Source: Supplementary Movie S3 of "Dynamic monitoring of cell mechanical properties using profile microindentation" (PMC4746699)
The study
The authors press a fine glass microindenter onto single cultured endothelial cells seen in profile, measure their stiffness and force relaxation, and follow these over time, including when the actin drug cytochalasin-D is delivered to the cell.

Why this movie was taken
It is an imaging check that accompanies the mechanical measurements; no indenter is used here. Living bovine aortic endothelial cells (BAECs) express LifeAct-GFP, a live marker of actin filaments (shown in grey; brighter means more signal), and are incubated in culture medium containing cytochalasin-D. From the file order this should be the 500 nM movie; a companion movie of the same length uses 1000 nM, and nothing in the two frames seen tells them apart. Single panel, fluorescence microscopy. The experiment lasts 120 min and the movie has 25 frames, so about 5 min per frame if evenly spaced (inferred). Exactly when the drug was added relative to the first frame is not stated. No clock or scale bar is visible in the frames seen.

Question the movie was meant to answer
Does the actin in the cell change during incubation in the drug, and if so how, where and how fast?

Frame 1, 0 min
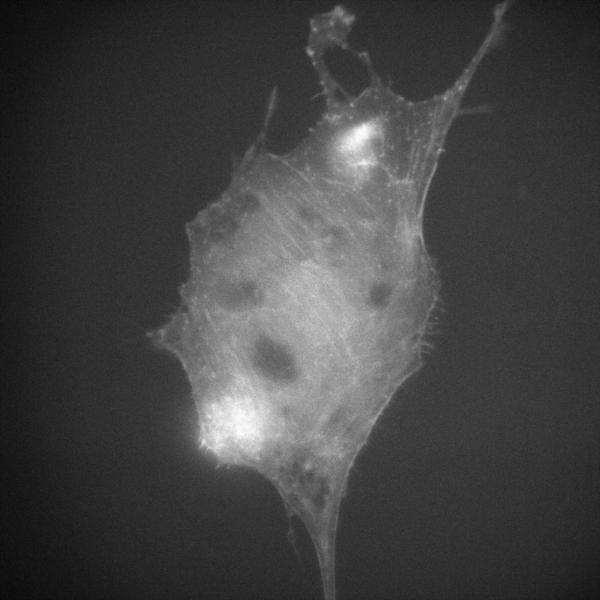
This endothelial cell keeps its spread shape by balancing actomyosin tension against its adhesions to the substrate. Stress fibres, bundles of actin filaments pulled on by myosin II, generally end at focal adhesions, while a thin cortical mesh supports the membrane and contributes much of the stiffness an indenter would feel. Filaments constantly lose and regain subunits. Cytochalasin-D caps their fast-growing barbed ends, so the experiment probes how long this architecture lasts when regrowth is blocked; in other cells, the network commonly breaks up and contracts into actin clumps.

For now the architecture is largely intact. LifeAct marks fine, roughly parallel fibres running obliquely through the body, and stronger bundles along the concave margins, which bow inward between anchored corners as expected of an edge under tension. Long tapered processes and short filopodia or retraction fibres show that the periphery is still attached. Two intense patches, one near each end, are probably dense actin or thicker cytoplasm, since widefield light sums through depth. The smooth dark ovals exclude the probe and may be vacuoles or a nucleus. Small puncta dot the upper lamella; because the time of drug addition is unknown, they could be normal actin structures or early drug-induced foci.

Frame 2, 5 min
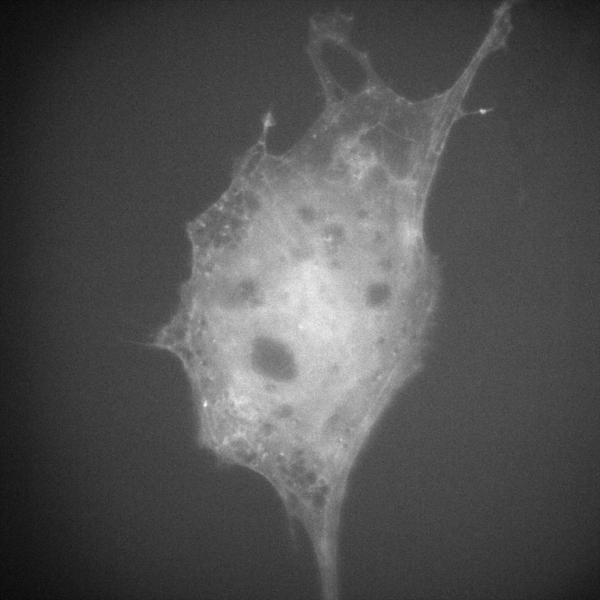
The cell's clearest early change is the loss of its most dynamic actin. Both dense LifeAct patches have given way to a weak, lacy mesh. This favours ruffles or similar protrusions that need constant assembly over merely thick cytoplasm, and fits cytochalasin-D capping barbed ends, although ruffles also subside on their own. The thin process on the upper left shoulder has shortened to a knobbed tip, so local tension probably exceeds its adhesion or actin support.

The oblique stress fibres have faded into a diffuse haze, but this is not good evidence that they have disassembled: the right margin blurs while the dark ovals and the mesh sharpen, so the focus now lies higher in the cell. The patches vanished even though a higher plane should have sharpened tall ruffles, so their loss is probably real. Small foci on the left and lower margins may belong to this upper plane and cannot yet be called drug-induced.

Bundles persist along the right-hand process and the rest of the outline barely moves, so the main adhesions hold. The raised background makes absolute brightness unreliable.

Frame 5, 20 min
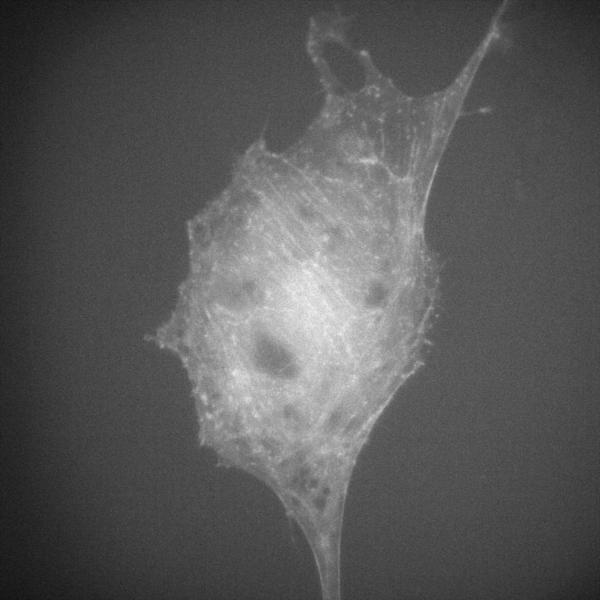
The cell still holds a basal array of stress fibres, so cytochalasin-D has not dismantled its load-bearing actin by 20 min. The focus stays high at 10 min; from 15 min oblique parallel LifeAct bundles again cross the body, and taut cables line the concave right margin. They return abruptly, together with the sharp lower edge, while the large dark oval blurs. This is better explained by focus returning to the substrate side than by regrowth. The dense patches stay absent from this plane, which supports their real loss.

The periphery changes more convincingly. The knobbed upper-left process shortens stepwise to a stub with a faint thread, suggesting that local tension exceeds its adhesion or actin support. The lower process and the web at its base are broader than at 0 min, because the concave edge toward the lower-left corner has moved outward. That edge may be pulling less hard against the membrane, or the cell may be spreading there.

Puncta dot the margins and upper lamella, and beaded spikes fringe the right edge; these may be early drug-induced foci, adhesion-associated actin or retraction fibres. The rest of the outline stays nearly fixed, so most anchors still hold.

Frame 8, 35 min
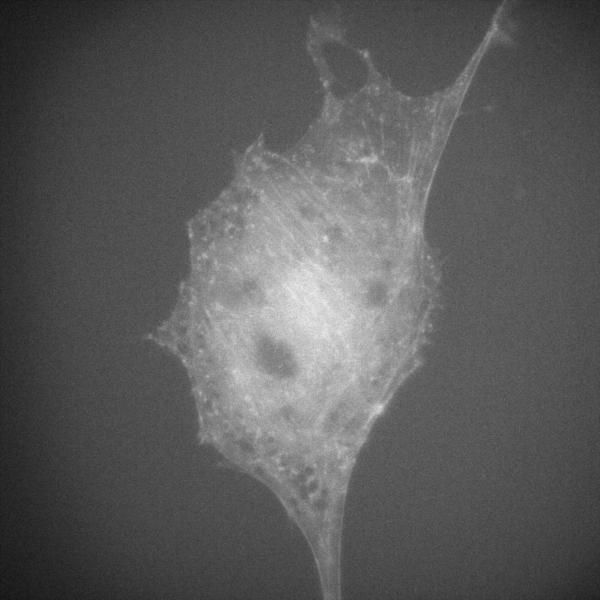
The cell keeps its basal stress fibres while actin shifts locally at one margin. Along the lower right edge, the taut LifeAct cable of 20 min becomes less continuous. A small spot appears just inside it by 25 min, shifts outward, and forms a broader bright node on the edge by 35 min. Because the spot moves rather than simply growing in place, a small ruffle, a fold or an actin-coated vesicle is at least as likely as myosin gathering filaments from a weakened bundle.

At the base of the lower process, more discrete puncta now lie between dark gaps. The left flank gains no clear excess of foci, and the brighter patches at the lower left fade. This is only weak evidence for drug-induced condensation so far; the gaps could be vesicles or cleared cortex.

The oblique fibres persist, though softer, and slight defocus may account for that. Most of the outline holds, so enough adhesions and stable bundles remain to resist collapse, but the concave lower-left edge keeps creeping outward.

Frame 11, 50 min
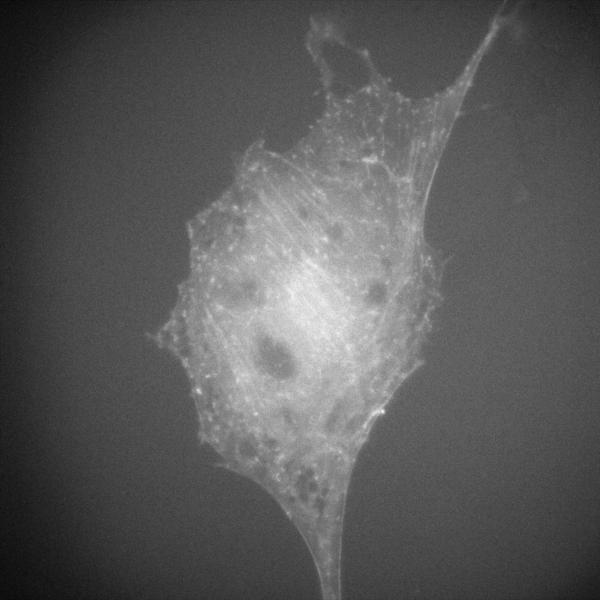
The cell's thin peripheral actin is beginning to break into foci while its basal cables still carry tension. In the upper lamella, LifeAct increasingly marks discrete puncta and short threads where fine continuous fibres ran at 35 min, and the two arms of the looped upper-left process thin and become beaded. The left flank also gains foci, including one that appears by 40 min and persists, though dimmer, to 50 min. The rise is modest and partly reflects sharper focus, but it fits filaments shortening under barbed-end capping while myosin gathers the remnants; myosin is not imaged.

The oblique stress fibres look crisper than at 35 min, so that earlier softening was probably focus. Bundled, crosslinked filaments probably turn over more slowly than the thin mesh. Most of the outline holds with them, although the concave lower-left edge advances a little further.

The lower-right node spreads along the edge at 40 min, bulges outward as a bright knob at 45 min, then shrinks to a small tip with a streak. Such a brief bulge fits a small ruffle, fold or bleb better than a failing cable.

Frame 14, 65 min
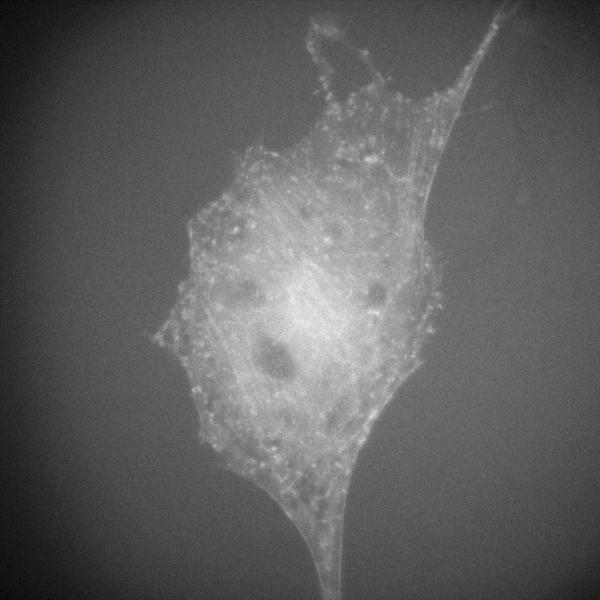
The cell's actin layout changes little over these 15 min: LifeAct foci on the left flank and in the upper lamella cover about as much area as at 50 min. Condensation may be slow at this stage, or new foci may be balanced by merging and dispersal. The spots look larger and rounder at 65 min, but slight defocus could produce that by itself.

Some local changes are clearer. The left arm of the looped process is strongly beaded and the right arm is a faint thread with a few knots, as expected if short capped filaments are gathering along a thin strand. A pair of foci just below the small right-hand dark oval becomes distinct by 60 min and persists.

The oblique stress fibres stay visible to 60 min, then look fainter at 65 min; one frame cannot separate thinning from focus. Straight bundles still run into the right-hand process, so tension probably persists there.

The lower-right knob flattens into a bright streak at 55 min, then dims as the edge smooths. That further favours a transient ruffle, fold or bleb over a failing cable.

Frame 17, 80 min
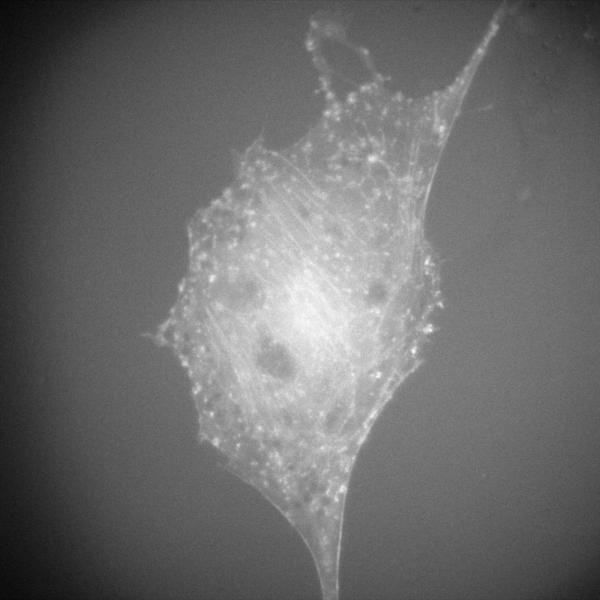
The cell now condenses its peripheral actin into foci much more strongly, while its basal stress fibres survive to 80 min. Compared with 60 min, when the fibres looked about equally crisp, bright LifeAct foci cover roughly twice the area along the bulging right margin and over half as much again on the left flank and in the upper lamella. Focus alone is therefore an unlikely cause. Small spots on the right margin brighten from 70 min into compact clumps, and a new focus inside that edge emerges by 70 min, strengthens by 75 min and persists. Such site-specific growth fits remnants of capped filaments merging, probably under myosin pull.

Not every focus grows: the pair below the small right-hand oval dims from 75 min but is still present at 80 min.

The oblique fibres look crisp again, so their faintness at 65 min was probably focus. Parallel strands now resolve along the lower right edge. Most of the outline holds, although the lower-left edge still creeps outward. Bundled, anchored actin therefore seems to resist this treatment longer than the thin mesh, although cell tension itself is not measured here.

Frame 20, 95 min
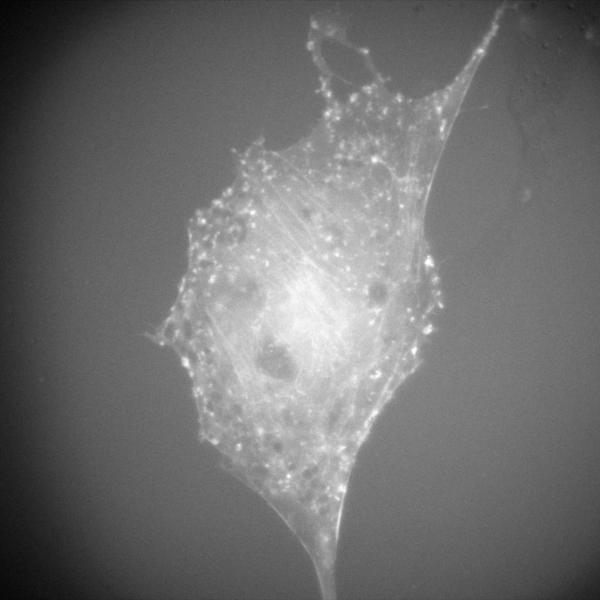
The cell starts to lose one of its marginal cables. Along the right side of the lower process, the taut LifeAct line runs nearly to the limit of the view at 80 min; its lower end then withdraws toward the cell body, by about two process-neck widths by 95 min. The part that remains becomes thicker and brighter, and the neck narrows slightly as that edge moves inward. This fits a bundle that broke or detached toward the process tip and is being gathered in, probably by myosin, rather than one dissolving evenly along its length.

Peripheral actin meanwhile packs into denser foci. A clump on the left margin brightens clearly by 90 min and persists, as does one at the top of the bulging right margin. The focus inside the lower right edge becomes a compact, curved clump. On the upper left flank, foci stand out around dark gaps, which could be vesicles or depleted cortex.

The oblique stress fibres look hazier in the lower body from 90 min, possibly from a small focus change, but several still cross the upper body. Parallel strands remain along the lower right edge, so most main anchors evidently hold at 95 min.

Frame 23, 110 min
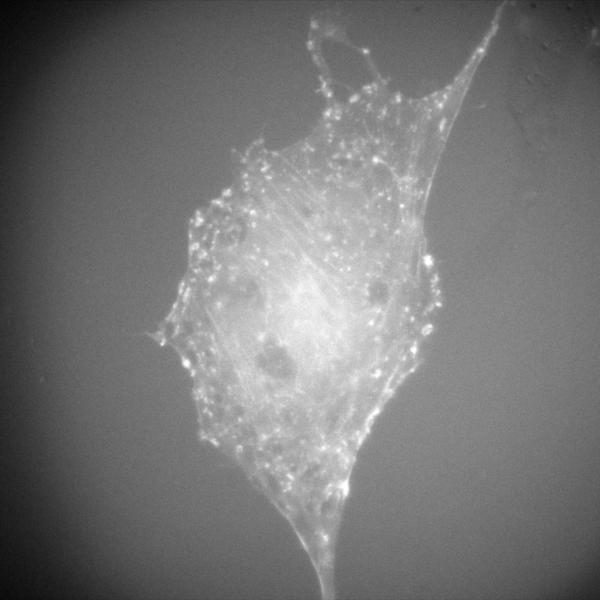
The cell completes the loss of one cable in the lower process and begins to lose the opposite one. The right-hand LifeAct line, already shortened at 95 min, is a short thick streak at 100 min, a stub at 105 min and a dense knot by 110 min, leaving the edge below it faint. It withdraws at a fairly steady pace, about another two neck widths, while a nearby focus inside the process stays put and sharp. This fits a released bundle being reeled in, probably by myosin, and makes focus or a passing fold unlikely.

On the other side, the thin web spanning to the lower-left corner reaches its furthest outward position at 105 min. By 110 min its edge has drawn back, leaving a faint spike near the corner, and the left cable has faded along its upper stretch and brightened nearer the tip. An upper anchor has probably given way.

The neck itself barely changes width, so its remaining adhesions still hold. One clump on the right margin becomes a small ring around a dark centre, perhaps actin around a vesicle or bleb. The oblique fibres look softer by 110 min but still cross the upper body, so gradual thinning remains uncertain.

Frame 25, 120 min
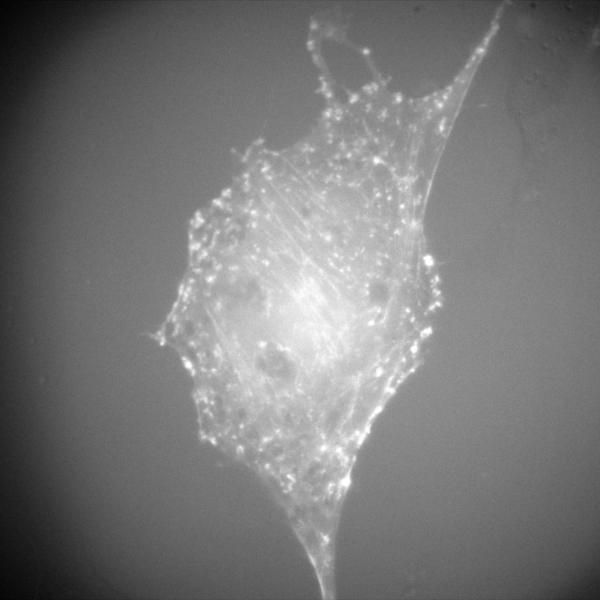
The cell is still losing bundled actin around the lower process, but it ends the movie spread and anchored. The knot left by the failed right-hand cable creeps about half a neck width toward the cell body, more slowly than before, while the neighbouring focus in the process stays put. This supports a released bundle being reeled in, probably by myosin, over a transient fold. The opposite cable shortens the other way: its upper stretch fades and its bright upper end recedes toward the process tip as the remaining part brightens. This suggests that it too was released near the lower-left corner and is contracting onto its surviving anchor, although local focus could contribute. The web it bordered draws back a little more.

The neck keeps its width, so adhesions and remaining actin, perhaps with microtubules or intermediate filaments, evidently suffice. The oblique fibres look crisp again, so their softness at 110 min was largely focus, and the ring on the right margin fills into a clump.

Over 120 min, the clearest response is gradual condensation of thin peripheral actin into foci, with late, local cable loss and several stress fibres surviving. Without an untreated cell here, drug causation remains an inference.

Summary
The endothelial cell holds its spread shape by pulling actin bundles against substrate adhesions, while a thin mesh supports the membrane. Cytochalasin-D caps filament barbed ends, so actin that turns over quickly should fail first. At 0 min, LifeAct marks oblique stress fibres, taut marginal cables and two dense patches. The patches disperse by 5 min, and a thin upper-left process retracts to a stub by 20 min. The stress fibres fade at 5 and 10 min and return from 15 min, which is a focus change. Thin actin of the flanks and upper lamella forms a modest number of puncta by 50 min, then condenses strongly into foci from about 70 min to the end, probably gathered by myosin. The concave lower-left edge creeps outward until 105 min. From about 85 min the right-hand cable of the lower process shortens from its outer end, becoming a knot by 110 min. By then the opposite cable begins to withdraw toward the process tip and the lower-left edge draws back. At 120 min the cell is still spread, with several stress fibres crossing its body.

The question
The movie answers this partly. Actin clearly changes: thin actin at the periphery gives way to foci, as comparing 20, 60, 80 and 120 min shows. This takes tens of minutes, accelerates around 70 min, and is strongest at the margins and in the upper lamella. Patch dispersal is faster, visible by 5 min. Central stress fibres largely persist: those in the upper body are only slightly weaker at 120 than at 20 min. Marginal bundles fail locally and late, from about 85 min. In the 1000 nM companion movie, the actin of another cell gathers into one bright mass within about 20 min, so the milder, slower response here fits a lower dose, though single cells cannot prove it. In chick fibroblasts, the related drug cytochalasin B disperses stress fibres within 15 min and leaves scattered actin patches by 30 min (PMC4847871). Causation by the drug is likely but unproven here, because there is no untreated cell and the time of addition is unknown. Focus shifts and rising background prevent measurement of total actin, and stiffness is not measured.

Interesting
1. The two dense patches vanish within about 5 min, long before foci dominate. They may be ruffles that need constant assembly. I am moderately sure of the loss but less sure of its cause, since ruffles also subside spontaneously. Vehicle controls, z-stacks and photobleaching recovery would test this.

2. The cell stays spread while its thin actin condenses, yet the concave lower-left edge flattens outward for 105 min and retreats only as its cable gives way. The edge bundle may lose tension before its anchor fails, or the membrane may spread as the cortex weakens. I am confident of the movement, not the mechanism. Traction force and paxillin imaging, with indentation of the same cell, would separate these.

3. Many marginal foci brighten in place, whereas the failed right-hand cable is drawn toward the cell body and the left one toward the process tip, each growing brighter as it shortens. Released bundles may contract onto whichever anchor survives, while foci stay tethered near adhesions. Cytochalasin B patches in fibroblasts do contain adhesion proteins, and that paper cites electron microscopy of patches with a myosin II core (PMC4847871). I am fairly sure of the motion and speculative about the cause. Tracking actin with myosin II and paxillin, with and without blebbistatin (a photostable form), would test it.

